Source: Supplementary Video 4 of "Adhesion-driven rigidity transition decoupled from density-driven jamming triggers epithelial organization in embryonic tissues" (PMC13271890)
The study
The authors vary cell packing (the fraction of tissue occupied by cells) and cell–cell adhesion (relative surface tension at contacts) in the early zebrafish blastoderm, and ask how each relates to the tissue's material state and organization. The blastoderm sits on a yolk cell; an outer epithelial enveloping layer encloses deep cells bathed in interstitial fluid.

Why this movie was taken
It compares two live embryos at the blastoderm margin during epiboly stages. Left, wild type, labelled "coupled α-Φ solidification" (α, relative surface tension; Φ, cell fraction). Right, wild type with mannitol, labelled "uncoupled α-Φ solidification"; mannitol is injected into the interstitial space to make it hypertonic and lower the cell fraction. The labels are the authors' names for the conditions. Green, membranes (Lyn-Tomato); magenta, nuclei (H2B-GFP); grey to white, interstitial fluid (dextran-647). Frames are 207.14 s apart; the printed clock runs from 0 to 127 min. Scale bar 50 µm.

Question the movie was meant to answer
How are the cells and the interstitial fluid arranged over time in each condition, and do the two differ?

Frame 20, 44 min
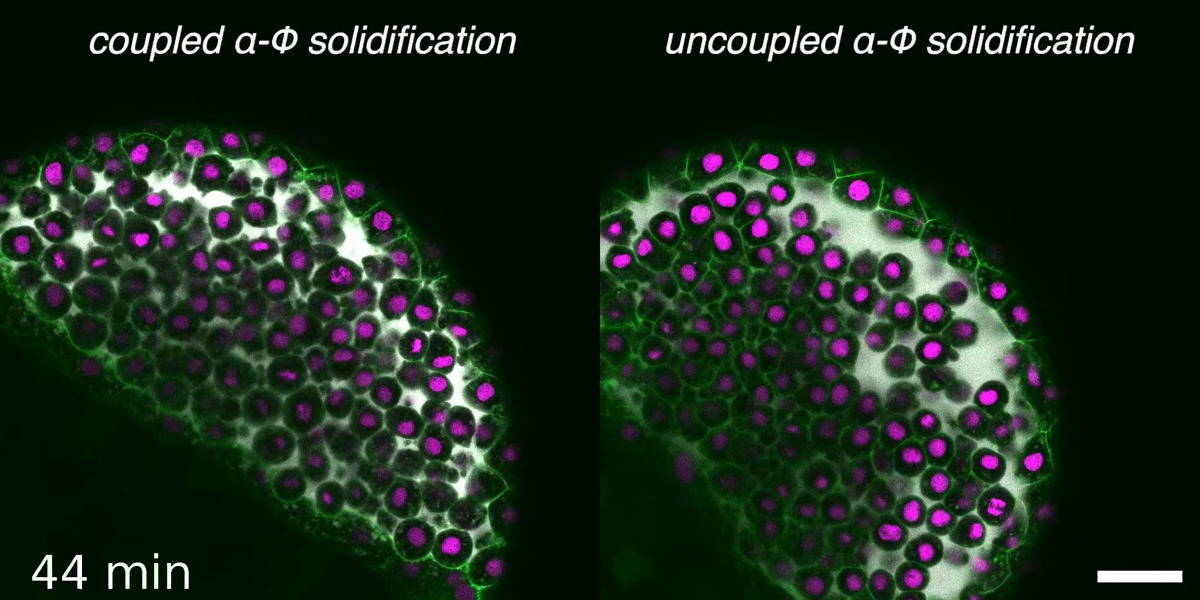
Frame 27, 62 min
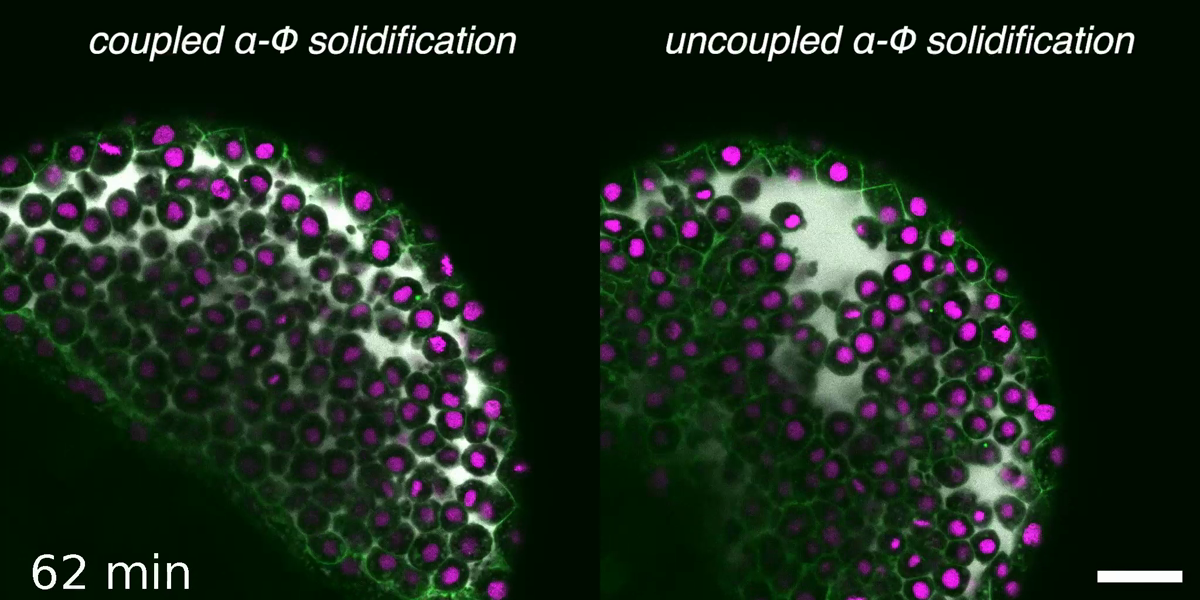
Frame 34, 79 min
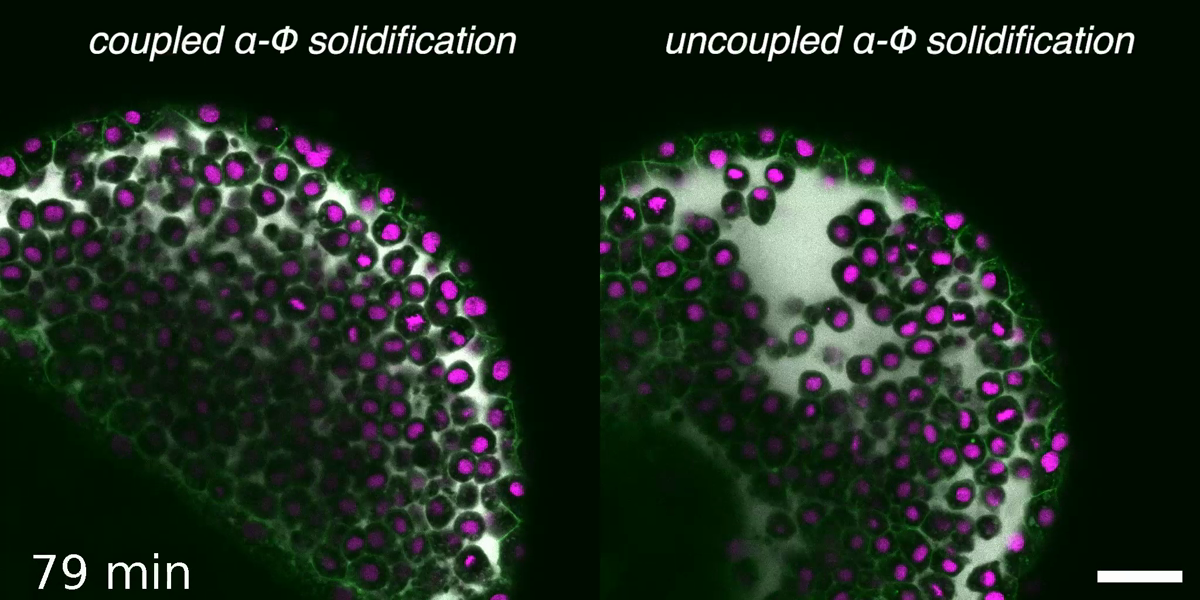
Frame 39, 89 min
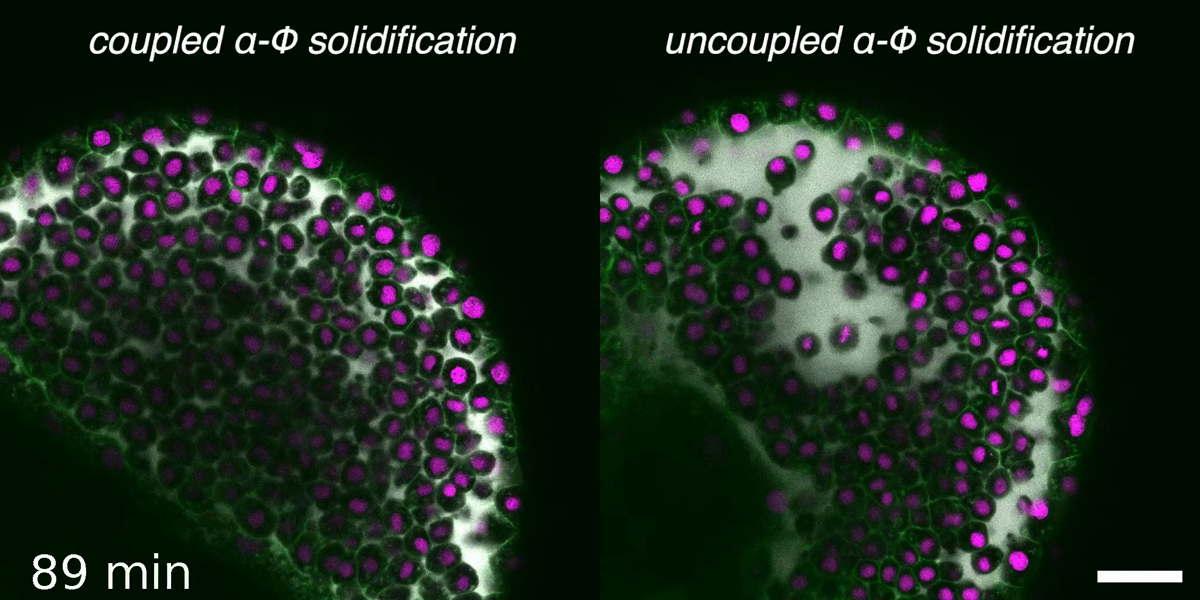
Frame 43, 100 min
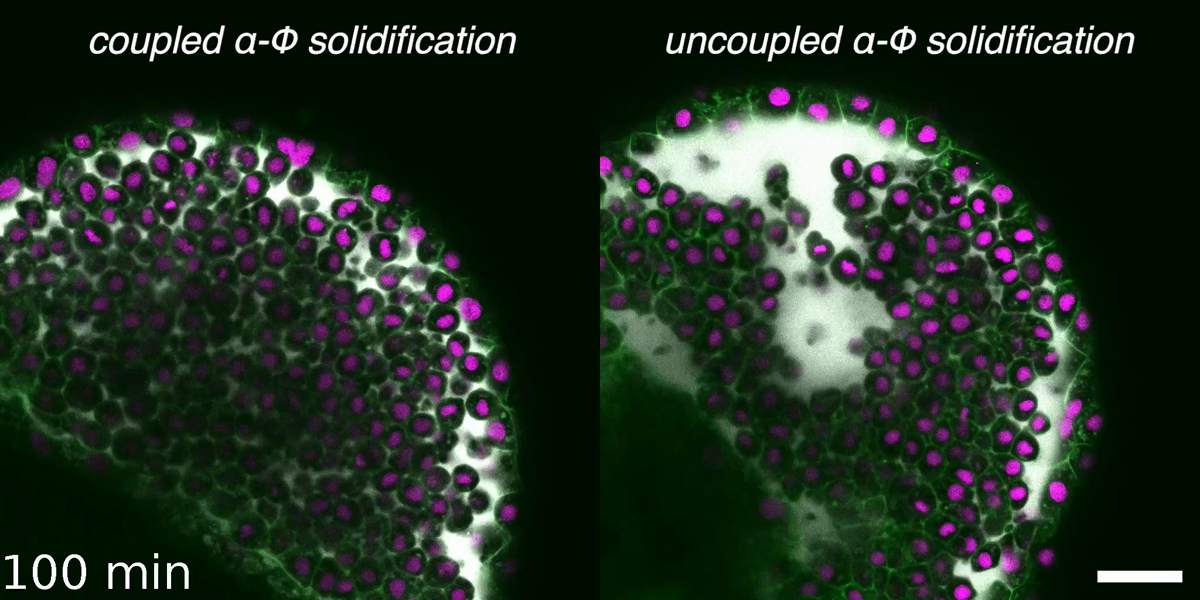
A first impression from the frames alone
Fluid coarsens into one deep lake that reopens after the tissue had compacted. Seen: fluid is reduced to separate pockets and a narrow inner cleft by 51-62 min, then the outer pocket and cleft join at 65-72 min into a broad lake cutting deep into the tissue. Simple progressive compaction would not reopen space. Inference: small gaps may empty into larger ones, as in lumen coarsening, or fluid pressure may pry cell groups apart along weak contacts. Migration or tissue bending could also open the cleft. An ectopic cavity like this is absent from the wild-type section.

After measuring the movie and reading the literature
Fluid lake widens again in one embryo slice
In one optical slice of one mannitol-treated zebrafish embryo the visible fluid halves and then regathers into a large lake; the paper already reports pockets merging into lumen-like spaces, and whether space truly reopened or the lake and cells moved through the slice was not settled.

What cannot be tested comes first: this movie is a single plane, so neither the fluid's volume nor its pressure is known, and the cause of the change stays open.

What is seen, in one section of one mannitol embryo, is real. Bright interstitial fluid covers 10,552 µm² at the start, 5,255 µm² at 62 min and 9,889 µm² by 76 min, at 3 of 3 thresholds alike. The outer pocket under the enveloping layer and the inner cleft join at 66-69 min. The one wild-type section shows no such trough. Only 38 of the 54 frames are distinct.

Did tissue part? If compacted tissue had been pried open sideways, cells on the two flanks should have moved apart. They did not: separation over frames 27-31 was -5.1±2.1 µm (42 of 69 nuclei-links), while the largest circle fitting in the fluid widened by 22 µm. The same test, given a synthetic 21 µm parting, read +14.4 µm. Outer-layer nuclei above were leaving the slice: 4 of 8 were still bright after four steps, against 7 of 8 in frames 16-21. I read this as lake and cells moving across the plane.

Several results go against or fail to support that reading. Wild-type outer nuclei turn over as fast (3 of 6 still bright) without a trough, and an earlier mannitol window lost more (1 of 5 kept) without one. Cells lying where the lake would form were not lost significantly more than others (2 of 12 kept, 36 of 106 overall, P=0.15). A third of the flank links were lost. There was no sudden refocus during the event; one comes at frames 37-39, in both embryos.

In other movies, gathering into one body repeats in 2 of 2 low-cell-fraction cases: the largest body's share rises from 54% to 91% (opto-RhoGEF plus mannitol) and from 27% to 100% (explant), while wild-type fluid signal falls to near zero. A halving and doubling appears in 0 of 2, though the former shows a weaker dip and partial return (16,968, 12,831, 14,813 px).

The paper states that pockets coalesce into lumen-like structures, citing this movie, and shows such lumens in Fig. 5 and Extended Data Figs 5 and 7. Coarsening of lumens into one cavity is known theory (PMC8445475), and cavities in zebrafish explants were known (PMC5450835). What remains is one unexplained dip and re-expansion of area. A 3D fluid volume of the same embryo would settle it.

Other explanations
A. True local opening after compaction (gaps draining into the lake, or pressure prying contacts). For: 2 visible pockets join and grow within 10 min. Against: no in-plane parting of tracked flanks in a test that recovers a synthetic parting. Opening along the unseen axis is untested. About 15%.

B. Active migration or tissue bending moving cells around a fixed fluid volume. For: margin at epiboly stages; left flank -8.8±1.2 µm (n=8) against outer layer -4.8±0.4 µm (n=7), frames 31-36; in that window one step, 31-33, does show separation (+1.9±1.1 µm). Against: right flank moved similarly (-7.9±3.0 µm, n=4). It overlaps the best explanation, since cells may migrate through the plane. About 18%.

C. Display scaling, bleaching or threshold. Against: 3 of 3 thresholds agree, bright level 201-206 from 45 to 76 min, brightness step only at frame 41. About 2%.

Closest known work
PMC13271890 (source, opened in passages): nearest; same movie, pockets coalescing into lumen-like spaces. Differs: no fall and return of fluid area described.
PMC8445475 (opened in passages): theory of microlumens coarsening into one cavity by fluid exchange and merging. Differs: micron-sized sealed lumens, theory.
PMC10656516 (opened in passages): hydraulic fracture and coarsening of adhesions in lipid vesicles. Differs: no tissue.
PMC5450835 (opened in passages): zebrafish explants form a clear fluid-filled cavity in 2-4 h. Differs: no coarsening time course, mannitol only in culture medium.
PMC8055543 (abstract only): blastoderm rigidity transition.
Left as new: only the dip and re-expansion of area in one section of one embryo, cause unknown.

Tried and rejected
Repeated frames as cause (16 of 54, removed). Threshold choice (3 of 3 agree). Sudden refocus (only at frames 37-39, after the event). Brightness step (frame 41). Affine strain of all long tracks (divergence 0.007, too few tracks; replaced by the stepwise flank test with a synthetic positive control). Fate of nuclei in the future lake (2 of 12 vs 36 of 106, P=0.15, not decisive). Outer-nucleus turnover as sole cause (wild type turns over as fast without a trough). First pixel script failed on import.

